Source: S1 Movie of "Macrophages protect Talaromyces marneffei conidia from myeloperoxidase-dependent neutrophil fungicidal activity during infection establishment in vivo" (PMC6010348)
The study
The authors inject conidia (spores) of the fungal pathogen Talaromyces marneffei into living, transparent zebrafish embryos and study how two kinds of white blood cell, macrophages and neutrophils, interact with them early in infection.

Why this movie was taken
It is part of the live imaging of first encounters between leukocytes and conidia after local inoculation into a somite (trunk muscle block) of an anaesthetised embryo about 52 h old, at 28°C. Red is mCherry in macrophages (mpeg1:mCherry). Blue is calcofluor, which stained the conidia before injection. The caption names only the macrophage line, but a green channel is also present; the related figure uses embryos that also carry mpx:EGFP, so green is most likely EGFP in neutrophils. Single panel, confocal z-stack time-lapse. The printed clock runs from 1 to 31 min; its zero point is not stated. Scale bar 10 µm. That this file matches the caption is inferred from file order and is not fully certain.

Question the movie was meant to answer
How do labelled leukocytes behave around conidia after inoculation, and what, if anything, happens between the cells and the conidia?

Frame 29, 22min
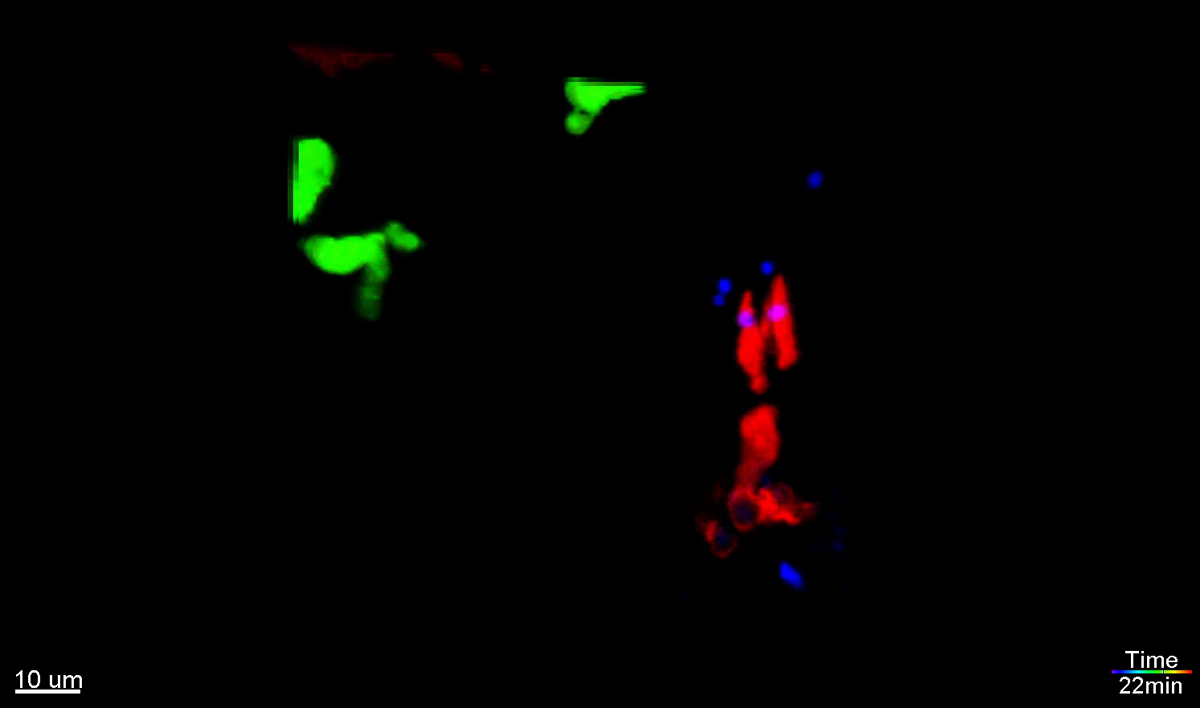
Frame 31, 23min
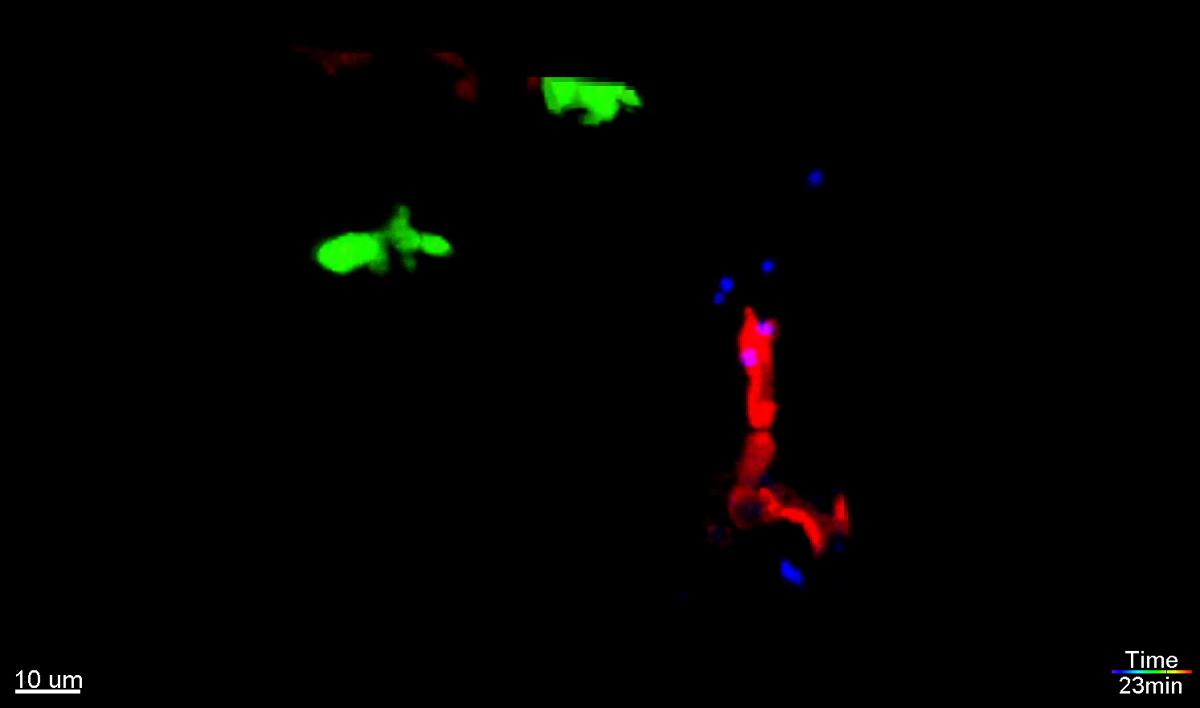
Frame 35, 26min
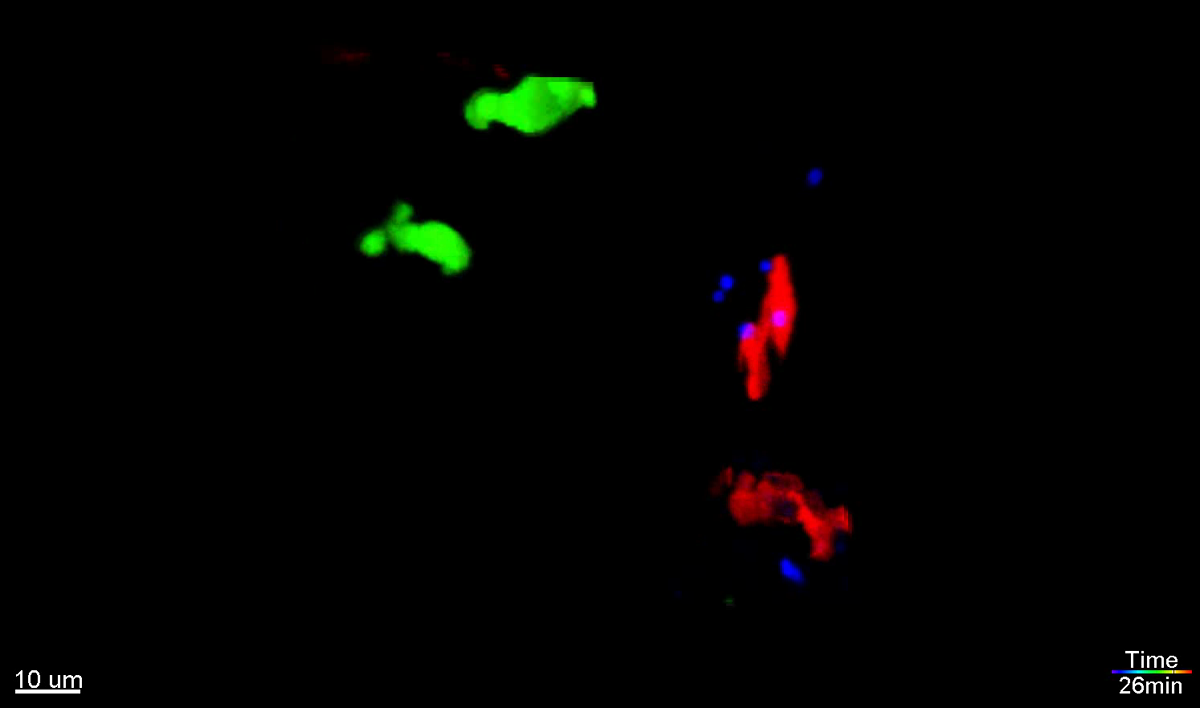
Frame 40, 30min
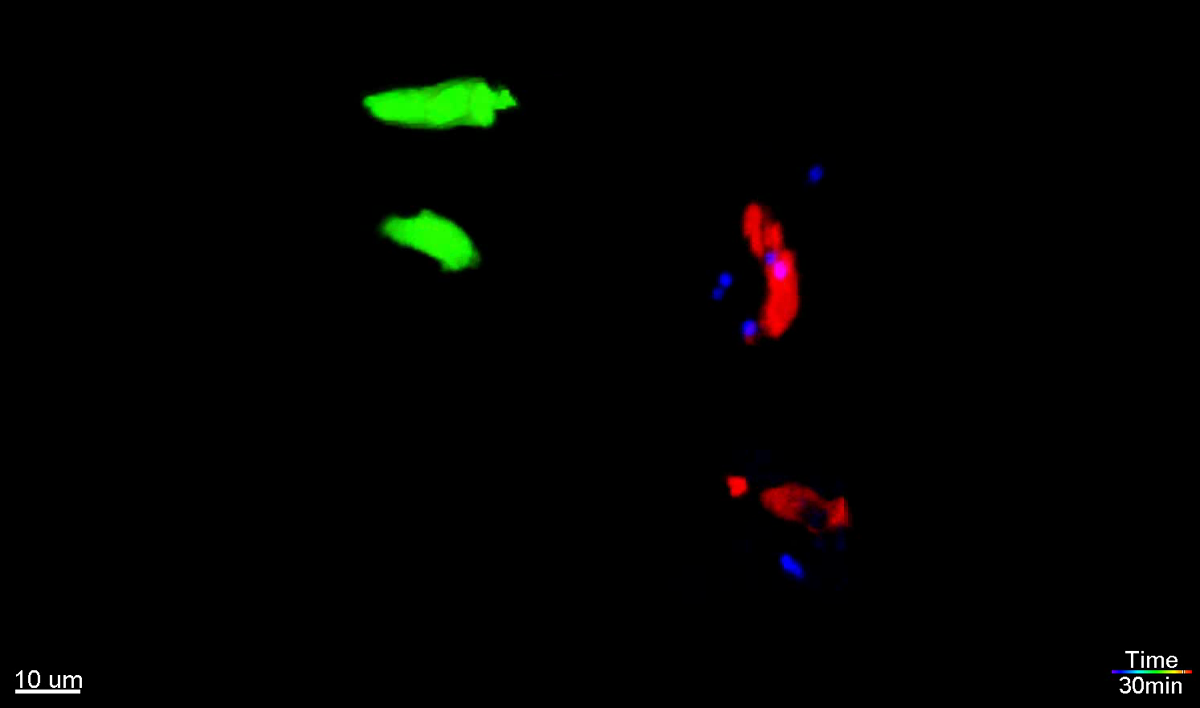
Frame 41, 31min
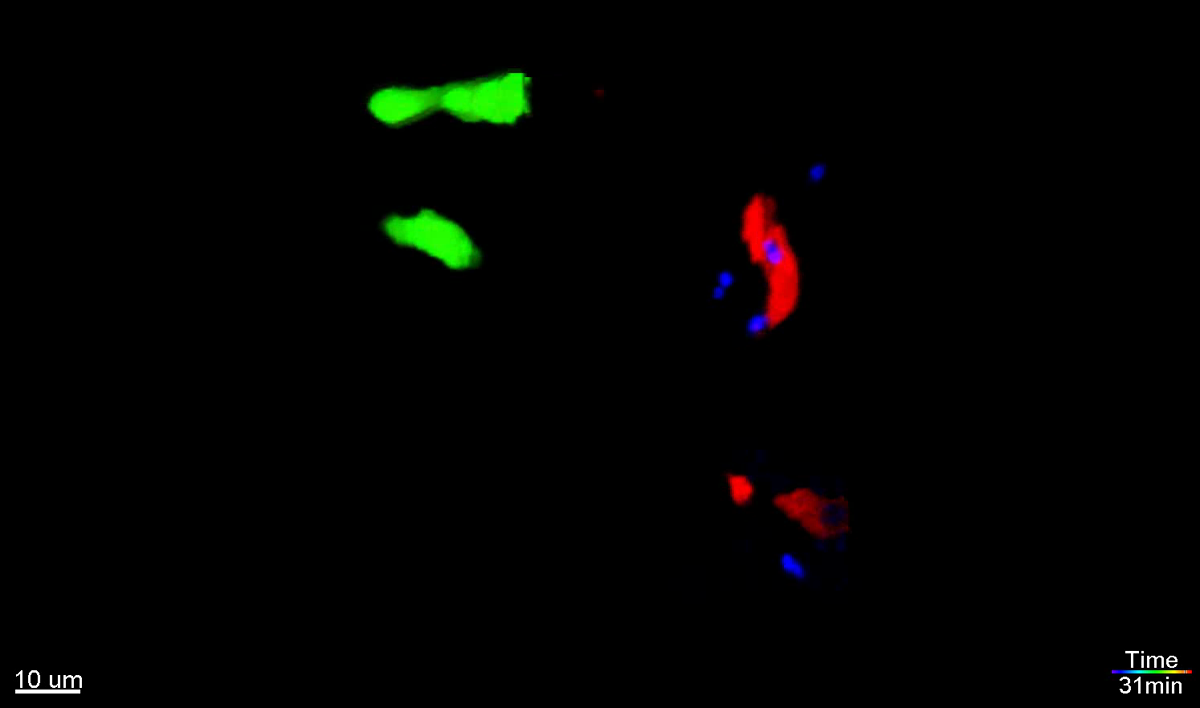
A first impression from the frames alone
The macrophage leaves a spore at the end of a thinning strand, then appears to pull it back. Seen: the main body moves off with another conidium while the second stays in place, capped by a shrinking mCherry lobe. The link is barely resolved by frame 40. At frame 41 the spore shifts toward the cell and touches its rear, while nearby free conidia do not follow. Earlier review of the later frames found that this pull continued. Inference: a macrophage may keep hold of a spore through a tether or incomplete cup while its bulk moves elsewhere. Uptake and commitment would then be separable and reversible over minutes.

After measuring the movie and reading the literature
A macrophage reels in a trailing fungal spore
Once, in one living zebrafish embryo, a macrophage shifted most of its body away from a spore it had already been moving, leaving the spore on a shrinking side arm about three minutes long in time, and then brought it back to the cell body within about two minutes.

What cannot be tested comes first. These are projections, so they cannot show whether the spore was enclosed, whether force passed through the strand, or with certainty that one cell was involved. The event was seen once, for one of three spores engaged by one macrophage in one embryo.

The observation itself is real. From frame 35 to 40 (about 27–30 min) the left spore hardly moves while the bulk of the macrophage shifts into its other arm. The red lobe on that spore shrinks from 1,155 to 140 pixels. A dim bridge joins lobe and body, and it is not just edge blur: on the spore side, red stays at 38–66 well outside the body edge in frames 38–40, against 0–5 on the free side. At frame 41 the link is unclear. The spore then moves 8.6 µm in about 2.3 minutes, mostly between frames 41 and 42, while free spores stay put. One measurement goes against the wording 'moves off': the gap to the body's nearest bright edge narrowed from 4.0 to 2.7 µm during frames 36–40, although the body's centre moved away.

The ordinary reading is favoured. The spore had already moved about 5 µm down and back with the cell at frames 30–33, and red area passed from left to right in frames 34–37. An already held spore in a thinning, retracting arm explains this. Against it, the spore looks nearly bare at frames 40–41 and only partly red at 44–45, total area was less steady earlier, and two separate macrophages can also touch without a dark gap. Reversible commitment is not supported: no release is seen.

S3 shows the same cells in a wider view and reveals a neutrophil that S1 omits, probably by a restricted depth range (inference). Its edge is 3.6–3.9 µm from the spore centre before the pull, and it stays behind as the spore leaves. It did not carry the spore; a push is not excluded. S3 is not a repeat, and S2 shows none.

The paper uses stills of this movie at 7, 19 and 34 min and reports phagocytosis; this episode falls between them. Its nearest relative is the group's later account of tethered spore transfer between neutrophils and macrophages. What remains new is a single macrophage regaining a spore from its own thinning arm, once. I score it as a modest case of known behaviour.

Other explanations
1. Spore outside or in an incomplete cup, held by a strand, then pulled in (about 18%). For: near-bare spore at frames 40–41. Against: earlier joint movement; no release seen. A thin sheath would look alike.
2. Two macrophages in contact, or hand-over (about 7%). For: two cells entered, and two cells that are clearly separate at other times also touch with no dark gap at frames 27–28 (lowest red 146–147), so a bridge alone does not prove one cell. Against: left loses area as right gains; when separate, the two cells show gaps of 0–4.
3. Neutrophil moves it (about 4%). S1 shows no green there (maximum at most 18), but S3 shows a neutrophil, 3.6–3.9 µm edge to spore centre in frames 38–41 and 6.8 µm at 42. It stays behind, so carriage is unlikely; a push or hidden depth contact is not excluded. It overlaps the spore in projection at frames 44–46.
4. Drift or display artefact (under 1%): free spores steady; S3 gives the same track.

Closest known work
Nearest: PMC6746390 (opened in part), same group and system. It reports neutrophil-to-macrophage shuttling with drawn-out tethers, including a tethered departing recipient macrophage, and drop-off with re-uptake. Same: spores and stretched cytoplasm. Differs: transfer between cells. Left as new: one macrophage leaving a spore on its own thinning arm and getting it back (n = 1).
PMC3791455 (opened by keyword): cultured macrophages hold bacteria by filopodial contacts up to 40 min, some breaking before uptake; it cites earlier reports of filopodia pulling targets in, but saw no inward pull. In vitro, external targets.
PMC6010348 (opened): same movie; phagocytosis only.
PMC7948798 (opening of abstract only): cups complete in 2–3 min; not this sequence.

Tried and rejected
Drift: rejected. Repeated frames: none, inter-frame differences all non-zero. Blur-only bridge: rejected to frame 40, unclear at 41. S3 as independent repeat: rejected, same cells. Upper-lower macrophage control: incomplete in a check, completed; it separates the cells in most frames but not at 27–28. The left/right area split uses a vertical midline and is coarse. Green distances in a check (from the blue blob edge) are smaller than in a check (from the spore centre). S3 bridge at frame 41 reads 75, equal to its seed, so the seed was probably already in the body; not used. Two spore signals stay apparent in the cell region in S3 until about frame 110, partly merged into one blob; later fate was not tracked. Eight literature searches, limited to titles and abstracts, found no exact match.

